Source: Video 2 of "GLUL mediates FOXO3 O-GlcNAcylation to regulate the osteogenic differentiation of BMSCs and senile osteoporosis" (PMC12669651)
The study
The authors study the enzyme glutamine synthetase (GLUL) in bone marrow mesenchymal stem cells, their differentiation into bone-forming cells, and senile osteoporosis. They use knockout mice, patient samples and cultured cells. Part of the work tests whether particular proteins associate with each other.

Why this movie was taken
It is a bimolecular fluorescence complementation (split-YFP) test in the human cell line HEK-293T. Cells carry TRIM25, an E3 ubiquitin ligase, fused to YFP residues 1-154, and UAP1, an enzyme that makes UDP-GlcNAc, fused to YFP residues 155-238. Neither fragment is expected to fluoresce alone; YFP (yellow) can re-form if the fusion partners bring the fragments together. Layout, judged from the frames: yellow fluorescence top left, greyscale transmitted-light-type view top right, overlay of the two bottom left, bottom right an empty grey panel. No control is shown in this file. Frame interval, duration and scale are not given, and it is not stated whether successive frames are time points, focal planes or different fields.

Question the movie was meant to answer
Is there YFP signal in cells carrying the two fusion proteins, and if so, where?

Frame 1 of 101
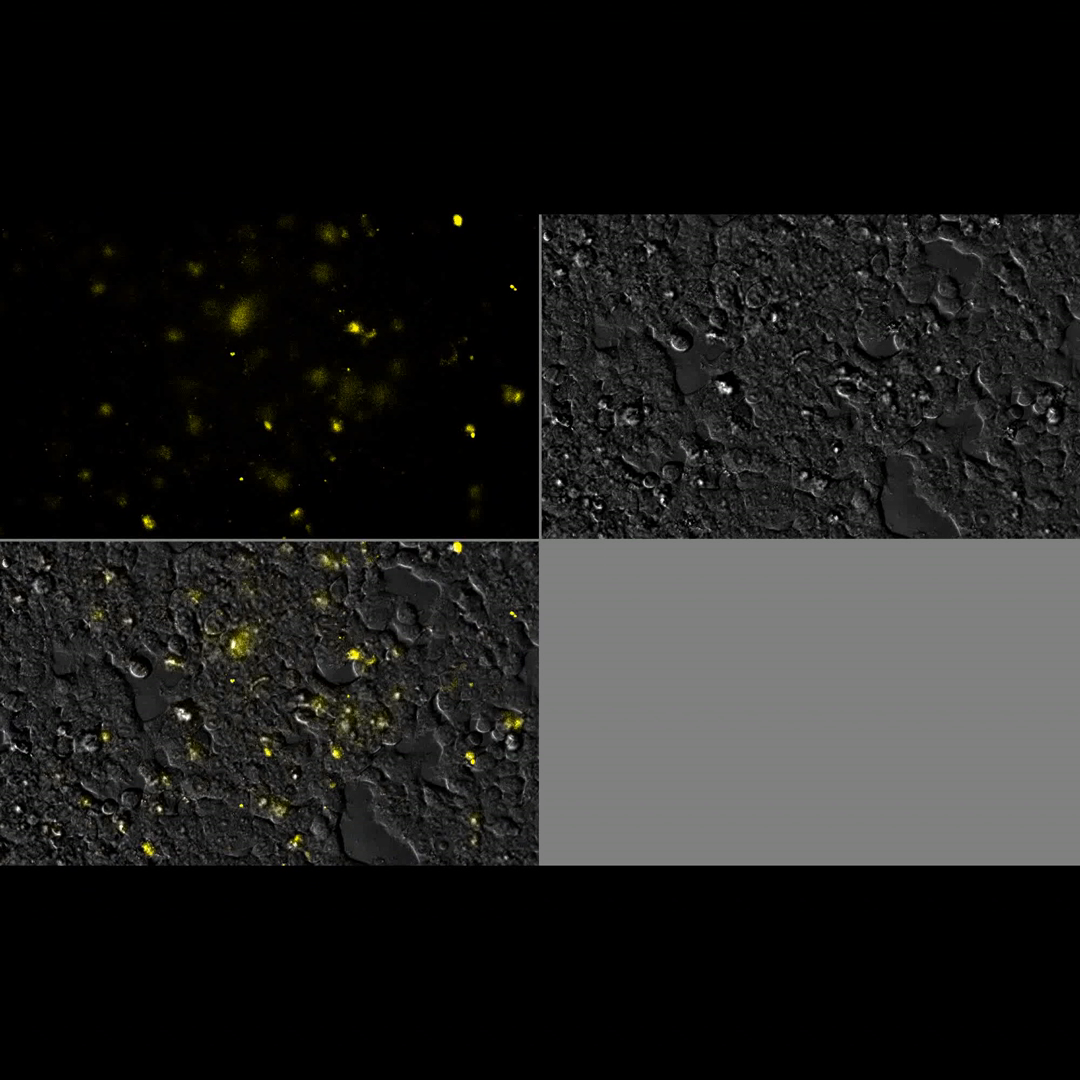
These HEK-293T cells are being used as living test tubes for one question: does TRIM25 come close enough to UAP1 to rebuild YFP? TRIM25 is a RING-type E3 ligase that selects proteins for ubiquitin tagging. UAP1 completes the hexosamine pathway, joining GlcNAc-1-phosphate to UTP to make UDP-GlcNAc, the sugar donor for glycosylation. Both are known mainly as cytosolic proteins, so a real complex would be expected largely in the cytoplasm. If the partners meet, the YFP halves fold together and the chromophore matures slowly. That reassembly is usually close to irreversible, so the signal records accumulated encounters and says nothing about whether UAP1 is ubiquitinated.

The cells already form a crowded, nearly continuous layer with a few bare gaps, and YFP-channel signal is present in scattered places while most of the layer is dark. Patchy transfection and unequal expression probably explain this. Some signal is a soft haze about the size of a cell or smaller, probably cells partly out of focus; some is compact and intense. Several bright spots coincide with highly refractile, perhaps rounded or dying material, where autofluorescence could contribute. Without a nuclear marker or control, neither compartment nor specific association can be settled here.

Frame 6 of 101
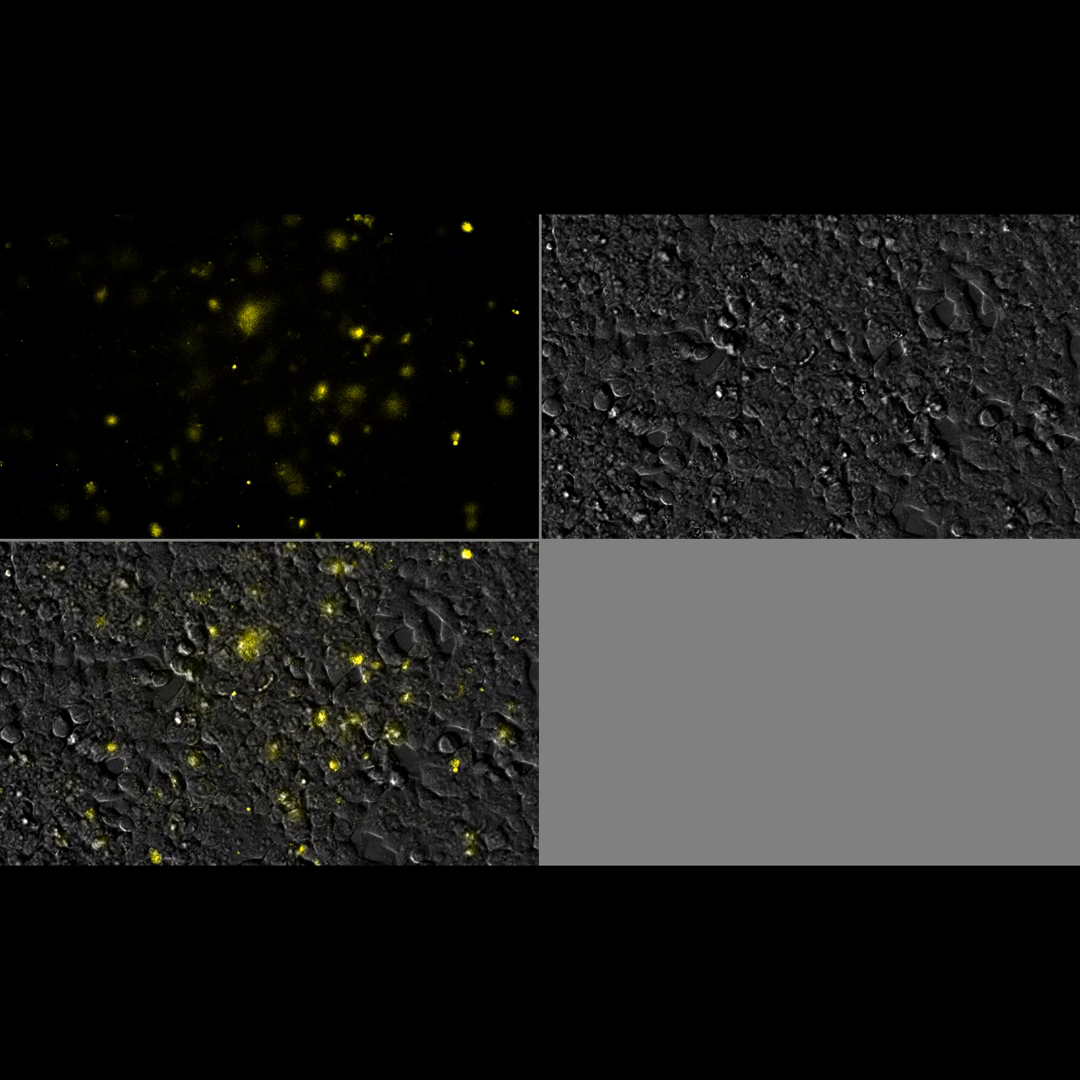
The HEK-293T cells are closing the gaps in their layer, both by spreading and by adding cells, which shows that the sequence follows one living field over time. Flattened cells and protrusions advance step by step: the left-hand gap shrinks to a sliver, the large lower one is mostly covered, and the upper one is subdivided, so bare space falls by about half. Actin-driven spreading toward free edges probably does most of this. At the left-hand gap a large round cell becomes two touching, smaller round cells between frames 2 and 3, and the pair then flattens together, as in a mitosis followed by respreading. Neither daughter shows clear YFP-channel signal, so division alone does not make cells bright.

Most YFP-channel patches persist in the same neighbourhoods, including the broad haze and several compact spots, as expected for long-lived reassembled YFP. From about frame 3 the total signal rises, by roughly a quarter over frame 1. One central hazy patch becomes compact and bright and a small spot appears beside the broad haze, while a bright patch near the right edge softens. New YFP could explain the rise, but so could rounding, movement through focus or the optics settling; the companion TRIM25–GLUL movie (Video 1) rises over the same frames.

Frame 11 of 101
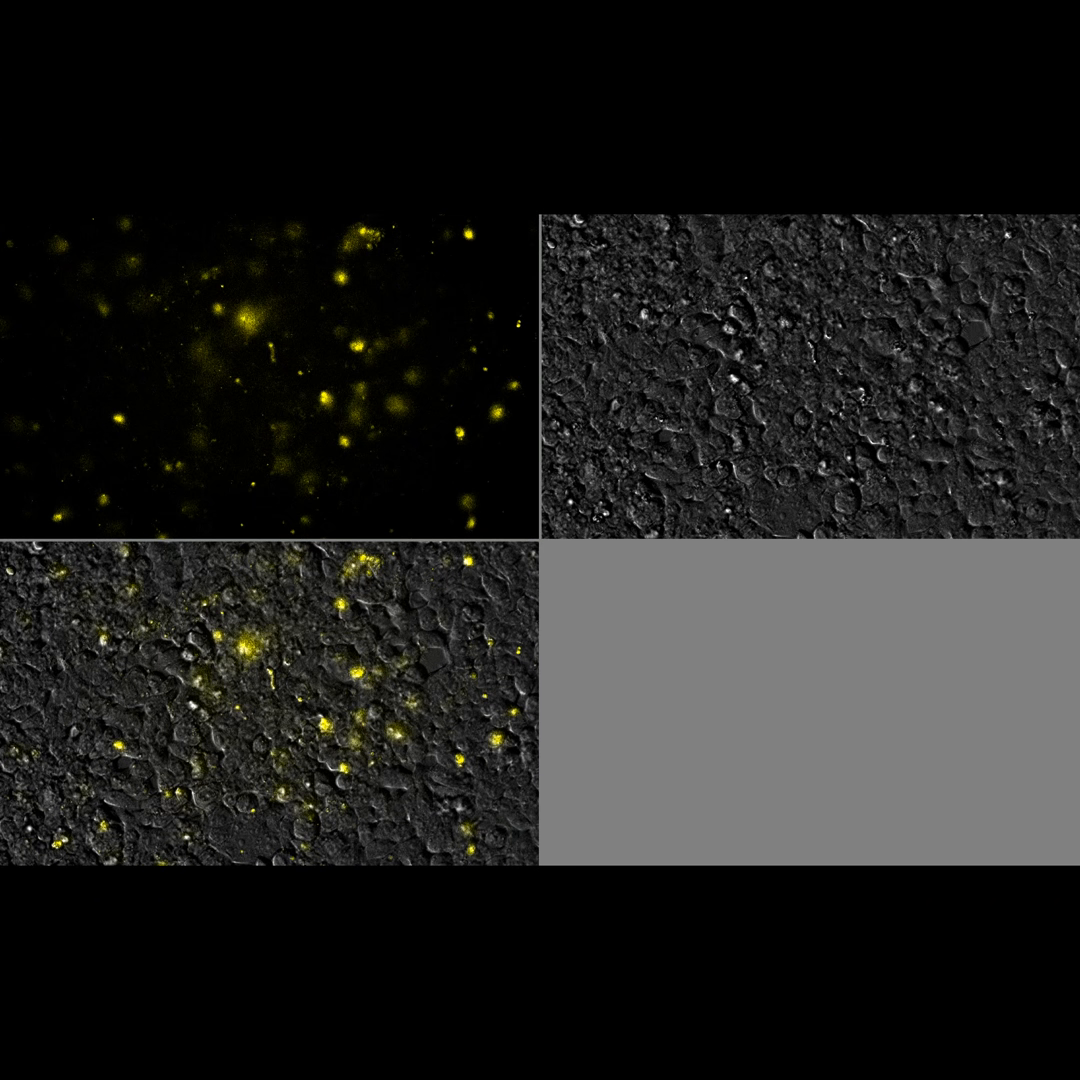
The HEK-293T cells have almost sealed their layer. The gap at the left disappears, cells then cover the lower-right openings, and apart from a slit at the lower left only a small polygonal space remains in the upper right, its edges still shifting as neighbouring cells push in and pull back. Near the former left gap a second round cell becomes two round cells between frames 7 and 8, so division is still adding cells. Edge activity and mitosis together indicate a living, growing culture, despite the scattered refractile material.

The YFP-channel signal strengthens across the field: its total rises by more than a quarter in this interval and bright spots become more numerous, although most cells stay dark. A hazy source near the top, to the right of the broad haze, becomes compact and bright, and the cluster above it grows into a granular group. The patch near the right edge that had softened is bright again, which fits a cell rounding or moving through focus better than loss and remaking of a nearly irreversible complex. A thin curved structure, already visible as refractile material, abruptly gains signal; its shape suggests debris or a cell remnant. The general rise is compatible with accumulating YFP, but the TRIM25–GLUL culture brightens at the same frames, so a shared focus or imaging change is equally possible and the rise is not specific to UAP1.

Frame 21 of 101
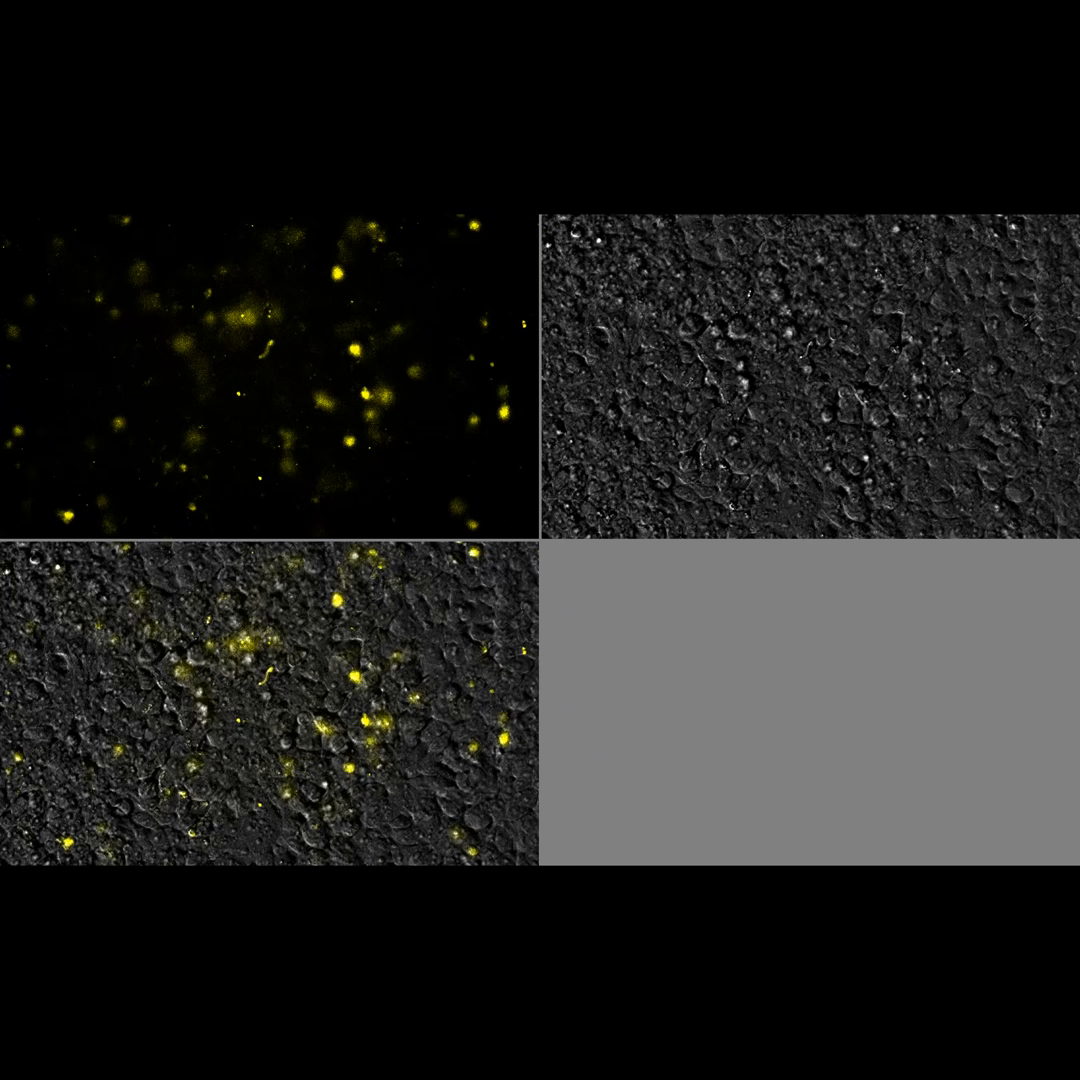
The HEK-293T cells finish sealing their layer: neighbours close over the last polygonal space by about frame 16, and small slits that open briefly elsewhere also close. With no lasting free edge left to spread into, the cells continue to shift and pack against one another, and their outlines become more crowded. Earlier divisions have probably contributed to that crowding.

The YFP-channel signal stops rising: it peaks near frames 13–14 and then falls by nearly a fifth, mainly as hazes fade. Nearly irreversible YFP should not be lost by simple dissociation, so bleaching, protein turnover, movement or focus are likelier. The remaining signal is redistributed among the same scattered sites. The source near the top, right of the broad haze, becomes a bright, rounded body and stays so, making it a better candidate for a lasting gain than the earlier flickering patches, although a cell rounding up and concentrating YFP it already holds would look the same. Lower down, one compact spot softens while its neighbour sharpens, and the broad haze dims and spreads sideways, probably through movement or focus. The thin curved structure bends and pivots as one piece, which supports its being a remnant carried by moving cells.

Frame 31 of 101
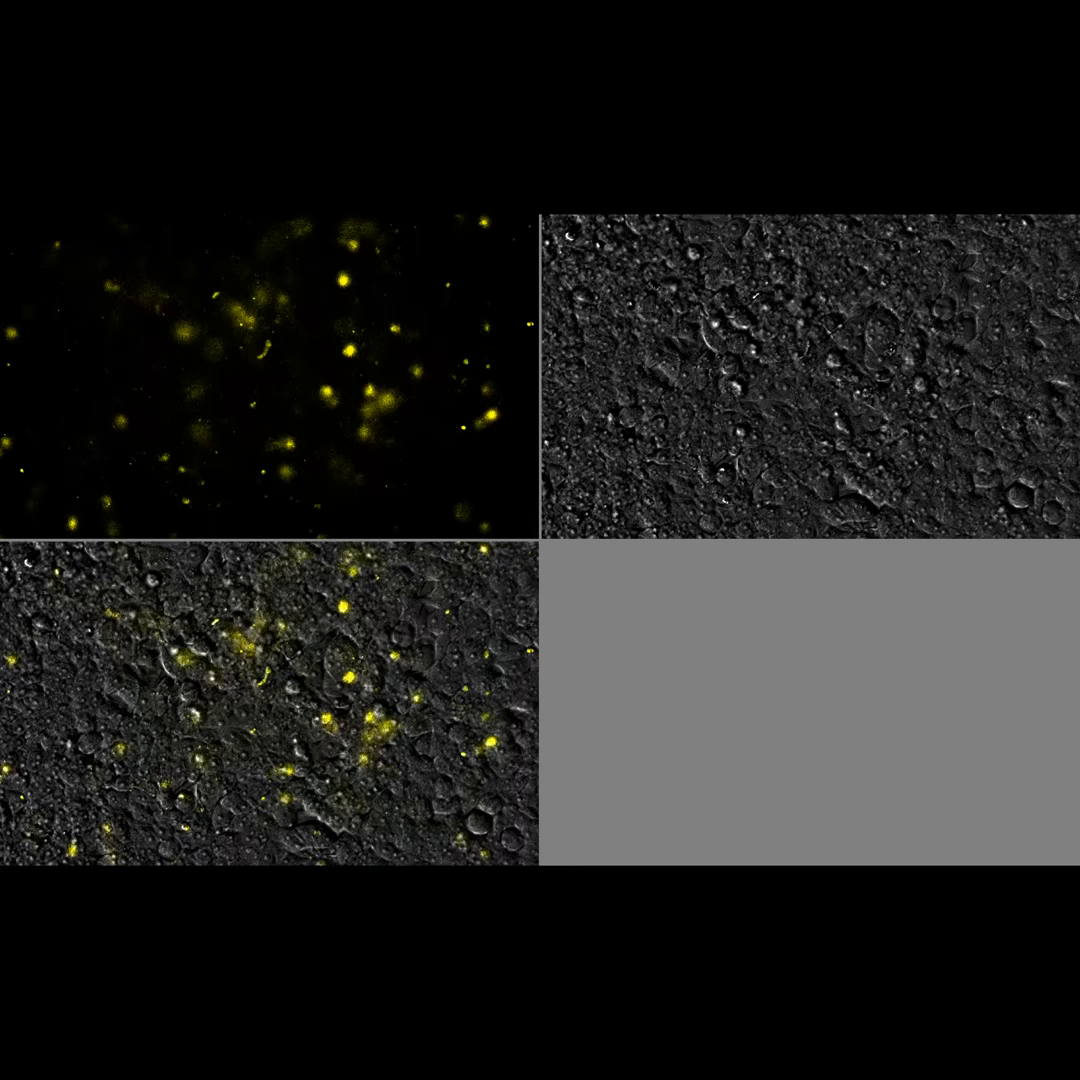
The HEK-293T layer stays sealed while its cells keep rearranging, so they are still mobile without a free edge. Neighbours change shape and outlines shift, and much of the centre now looks flatter. At the lower right one large cell stays round through the whole interval and drifts little, while a second, briefly rounded outline appears beside it at the end. A cell rounded for division would usually divide or respread sooner, so this persistent rounding suggests an arrested or detaching cell, though I cannot tell which. It carries no YFP-channel signal; the nearby bright spot belongs to a different site.

The total YFP-channel signal is nearly steady, and cells appear to carry it with them without spreading it. The bright round body near the top holds, strengthening its case as a stable source. A compact spot below the right-hand cluster drifts toward it and softens, while the right-edge patch moves inward and elongates.

Near the lower-right corner, a haze condenses into a bright spot, holds through several frames, then returns to haze in the same place. Nearly irreversible YFP should not disassemble so readily, so a cell probably rounded and respread, or passed through focus. New TRIM25–UAP1 pairing remains undemonstrated here.

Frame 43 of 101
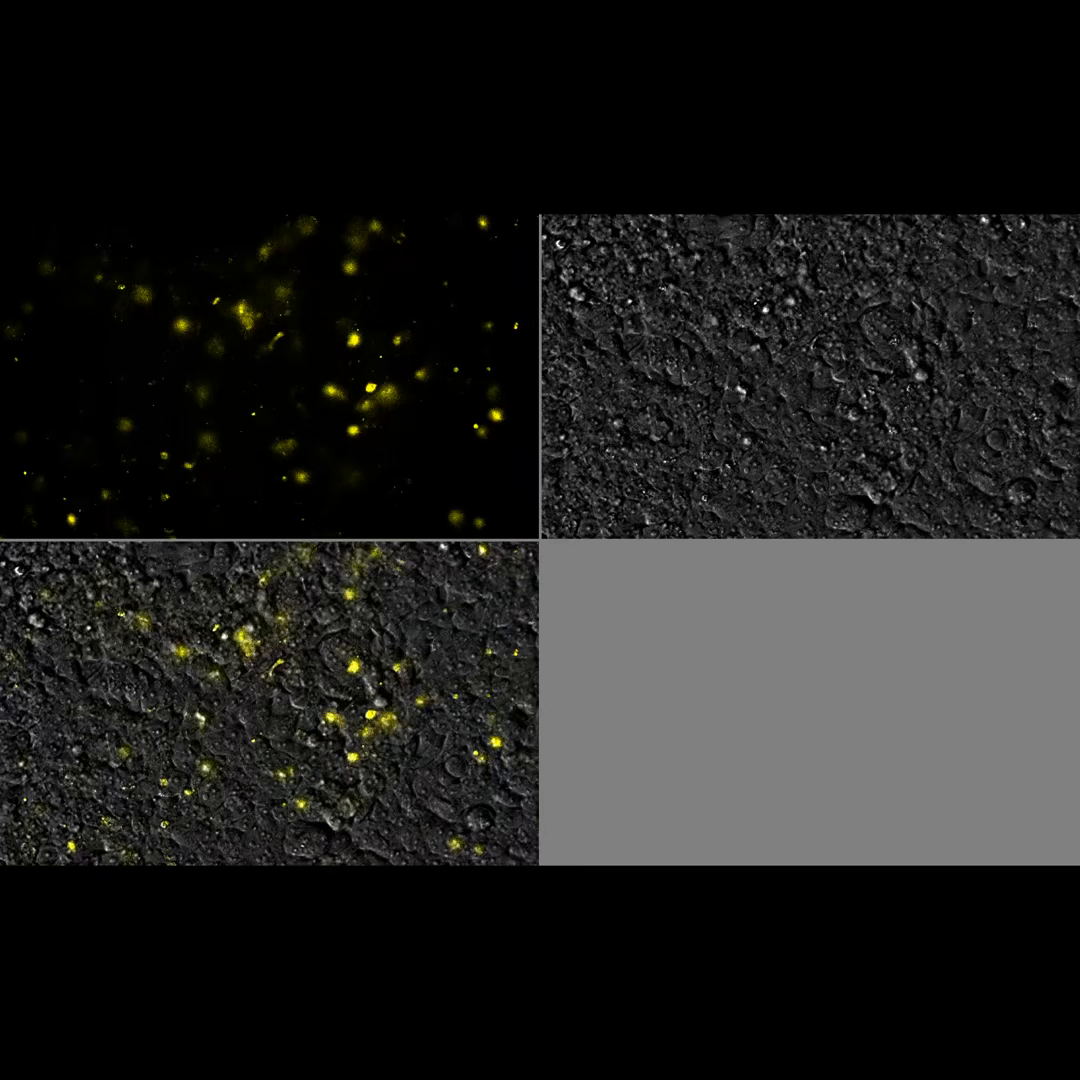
The HEK-293T cells remain a sealed but mobile layer, and individual cells, rather than the population, still account for the changes in YFP-channel signal, whose total hardly moves. At the lower right the briefly rounded second outline is gone by the next frame, but the large round cell stays round. From about frame 40 its smooth interior becomes coarse and granular, and refractile bodies gather inside it. Prolonged rounding followed by granularity suggests a cell starting to die, although I have no death marker. It remains dark in the YFP channel.

Within the right-hand cluster, one source becomes steadily smaller and more intense, and a hazy source just below it also becomes compact and stays so. Both gains last over several frames, so they are more than flicker, but shrinkage with brightening fits a cell rounding and concentrating existing YFP as well as new TRIM25–UAP1 complementation.

The round body near the top holds until late, then dims and shrinks, so my earlier case for it as a stable source is weakened. The lower-right haze condenses again and slowly softens, repeating its reversible behaviour. Most cells stay dark.

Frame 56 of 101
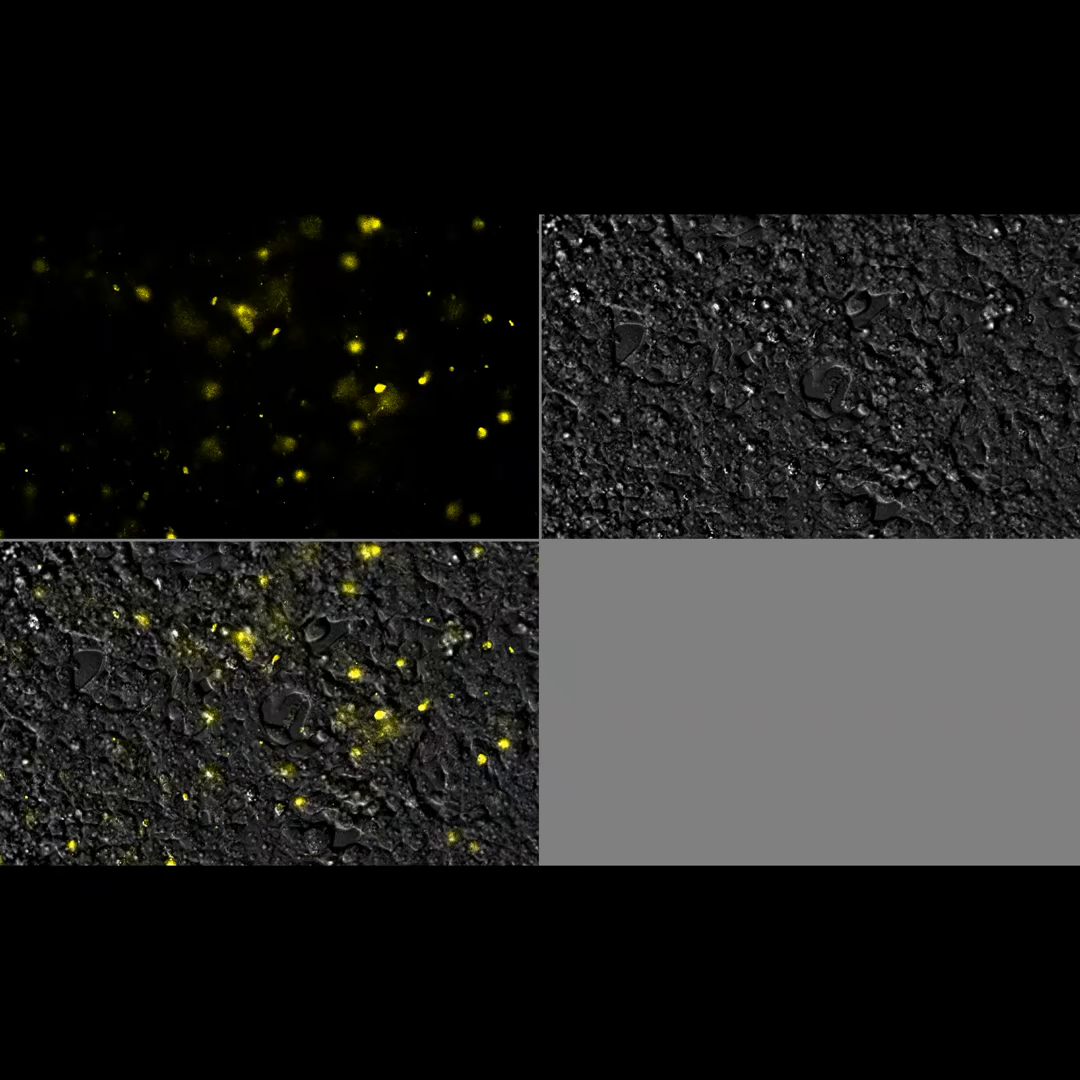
The HEK-293T layer is losing its seal. At about frames 44–46 a small angular space opens at the left and a smooth, rounded area with a raised rim appears near the centre, with a curved fold inside it; an opening above and to the right of the centre follows near frame 49, and one near the lower edge by about 53. All grow gradually from small beginnings. Crowded cells are probably pulling apart or detaching under contractile tension, though very flat cells or fluid-filled blisters could look similar.

The large round cell at the lower right collapses near frame 48 into refractile fragments, which fade from view over the next few frames while neighbours cover the site. Coming after prolonged rounding and granularity, this is probably a cell death. Neither the cell nor its fragments are bright in the YFP channel, so dying material is not automatically fluorescent here.

The YFP-channel signal still shifts among scattered cells, with little change in total. The source just below the right-hand cluster softens, as does one at its left side, so the lower source's earlier gain was not lasting; the cluster's intense compact source persists. The broad haze in the upper middle condenses into a brighter patch, and sources toward the top and right edge also brighten or become more compact, again without recruiting the dark majority. A refractile clump at the upper right is present in one frame only and is probably passing debris.

